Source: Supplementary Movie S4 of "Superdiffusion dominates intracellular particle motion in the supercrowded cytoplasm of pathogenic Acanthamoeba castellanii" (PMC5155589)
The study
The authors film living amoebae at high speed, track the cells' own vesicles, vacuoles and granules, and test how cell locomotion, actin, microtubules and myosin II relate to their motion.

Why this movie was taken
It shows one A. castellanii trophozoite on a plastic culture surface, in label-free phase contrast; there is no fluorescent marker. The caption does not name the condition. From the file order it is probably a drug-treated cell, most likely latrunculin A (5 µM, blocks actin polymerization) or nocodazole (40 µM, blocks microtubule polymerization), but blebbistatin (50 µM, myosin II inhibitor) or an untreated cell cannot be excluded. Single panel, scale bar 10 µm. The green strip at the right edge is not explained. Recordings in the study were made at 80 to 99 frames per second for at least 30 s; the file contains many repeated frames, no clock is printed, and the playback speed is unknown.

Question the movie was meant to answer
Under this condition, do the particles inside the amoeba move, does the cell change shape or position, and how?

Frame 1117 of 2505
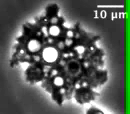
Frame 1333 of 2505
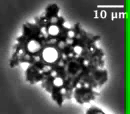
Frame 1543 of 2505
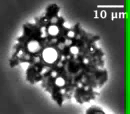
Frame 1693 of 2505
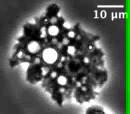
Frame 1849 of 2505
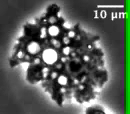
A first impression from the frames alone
Several distant organelles change their motion at about the same time. Seen: until about frame 1117-1333 the traveller stays within about 1 µm and the largest vacuole is almost fixed. The vacuole below the nucleus drifts one way, and a small bright vesicle near the far flank has crept about 1.3 µm toward the base of the cell. Between about 1333 and 1693 the traveller runs, the largest vacuole and its big neighbour start to slide, the vacuole below the nucleus reverses, and the flank vesicle turns back. A second vesicle beside the nucleus begins moving about 1.5 µm toward the tip side. Inference: independent thermal jostling should not switch together. A cytoplasm-wide change such as a contraction, a pressure change or the release of a constraint could do this without a visible change of cell outline. The onset is judged by eye and individual onsets may differ.

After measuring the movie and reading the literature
Organelles change course together, but not as described
In one amoeba treated with a microtubule-blocking drug, 13 of 19 tracked organelles changed speed or direction within the same short stretch of film, somewhat more than chance predicts, but with no common direction, about 100 frames earlier than first noted, and with a similar cluster in an untreated cell.

An amoeba's interior is packed with vacuoles and vesicles pushed about by active forces. The first reader saw six of them change their motion at about the same time and suspected a cell-wide change. Figure 8A of the paper appears to show this same cell, treated with nocodazole.

What went against the claim: the stated window, 1333-1693, holds no more turning points than shuffled timing gives, 11 of 19 organelles against 12.8 expected. The visible switches of the six organelles spread from about frame 900 to 1800. The vesicle beside the nucleus turns near 1030, the vacuole below it near 1230, the flank vesicle near 1470-1570, the largest vacuole starts gradually, and the traveller speeds up in steps. The movements themselves are real.

What supports it: a blind search found an earlier, narrower cluster. Between 1181 and 1290, 13 of 19 organelles changed velocity, spread across the cell. After correction for the settings tried, p is 0.017. A second tracker agrees and treating neighbours as coupled weakens but does not remove it. It is not robust to the break penalty: at 0.1, 0.5 and 0.8 it is not significant, and at 0.05 the strongest cluster is elsewhere. Unsynchronised controls gave no false cluster in 12, while a common switch injected into 16 of 19 tracks was found in 9 of 12.

The velocity changes were ordinary in size, had no shared direction, and a common shift or strain explains at most 29% around the switch. Fourteen of 19 organelles became faster and five slower. So a contraction or stream visible in the plane is not supported. The scale bar, edges and neighbouring cell show no stage, focus or clock jump there; a real image jolt at 2096-2101 comes later.

Of two other movies with enough tracks, untreated S1 has a cluster (corrected p 0.005), possibly through its crawling, and S5 has none (p 0.38). Nothing therefore ties the effect to nocodazole. S3 had too few tracks and S2 was not tracked.

The paper reports active superdiffusive motion and flow, pooled per particle, and never compares turning times. Searches found coupling between organelles elsewhere, not this measurement in an amoeba.

Conclusion: mostly individual, persistent active motion, with a modest shared change near frame 1250 in one cell. Its cause is untested; pressure, height or release of a constraint are inference only.

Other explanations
1) Chance: independent persistent motion with no coupling (about 30%). For: onsets of the six named organelles are spread, stated window not enriched, penalty dependence, rise of mean speed afterwards not significant (p 0.44), no cluster in S5. Against: corrected p 0.017. 2) Jostling or flow set off by the large moving bodies in a packed cell (about 15%). For: crowding; alignment of near neighbours 0.44 and affine share 0.39 at frame 1400. Against: alignment absent at 1220, weak at 1280; neighbour-group null still p 0.004-0.05; traveller starts before it. 3) Whole-cell contraction seen as a common strain (about 3%): measured and not found at the switch. 4) Stage, focus, codec or clock artefact (about 2%): measured and not found near 1250. A brief whole-image jolt does occur at 2096-2101, so the 2036 peak is suspect. Purely thermal jostling is the wrong null: the paper reports active, superdiffusive motion.

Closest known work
Nearest, opened: PMC5155589, the source, same cell and particles; reports active superdiffusion and flow, does not compare turning times. Left as new: a modest statistical cluster of turning times in one cell. PMC13680970 (opened at passages): plant organelles, speeding up one class changes motion of others; same idea of coupling, different cells and an imposed perturbation. PMC6125338 (opened at passages): fibroblast vesicles depend on myosin II; per-vesicle statistics, no between-vesicle timing in the passages read. PMC7759381 (abstract only): organelles and actin co-move in frog egg extract, with a shared direction absent here. PMC10403238 (abstract only): motor-driven flow against crowding in reconstituted networks.

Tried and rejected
Synchrony in 1333-1693. Common shift, stretch or contraction. Stage, focus or clock artefact near 1250. Higher image change after about 1550, but the track-speed peak is not significant. A check failed on a software argument and was redone; a check was cut off, so its per-track table was rerun in a check. Second tracker lost track 7, dropped. Correction over settings, missing in my first version, now done. Not possible here: original uncompressed recording, more nocodazole cells, motion relative to the crawling S1 cell was not computed.

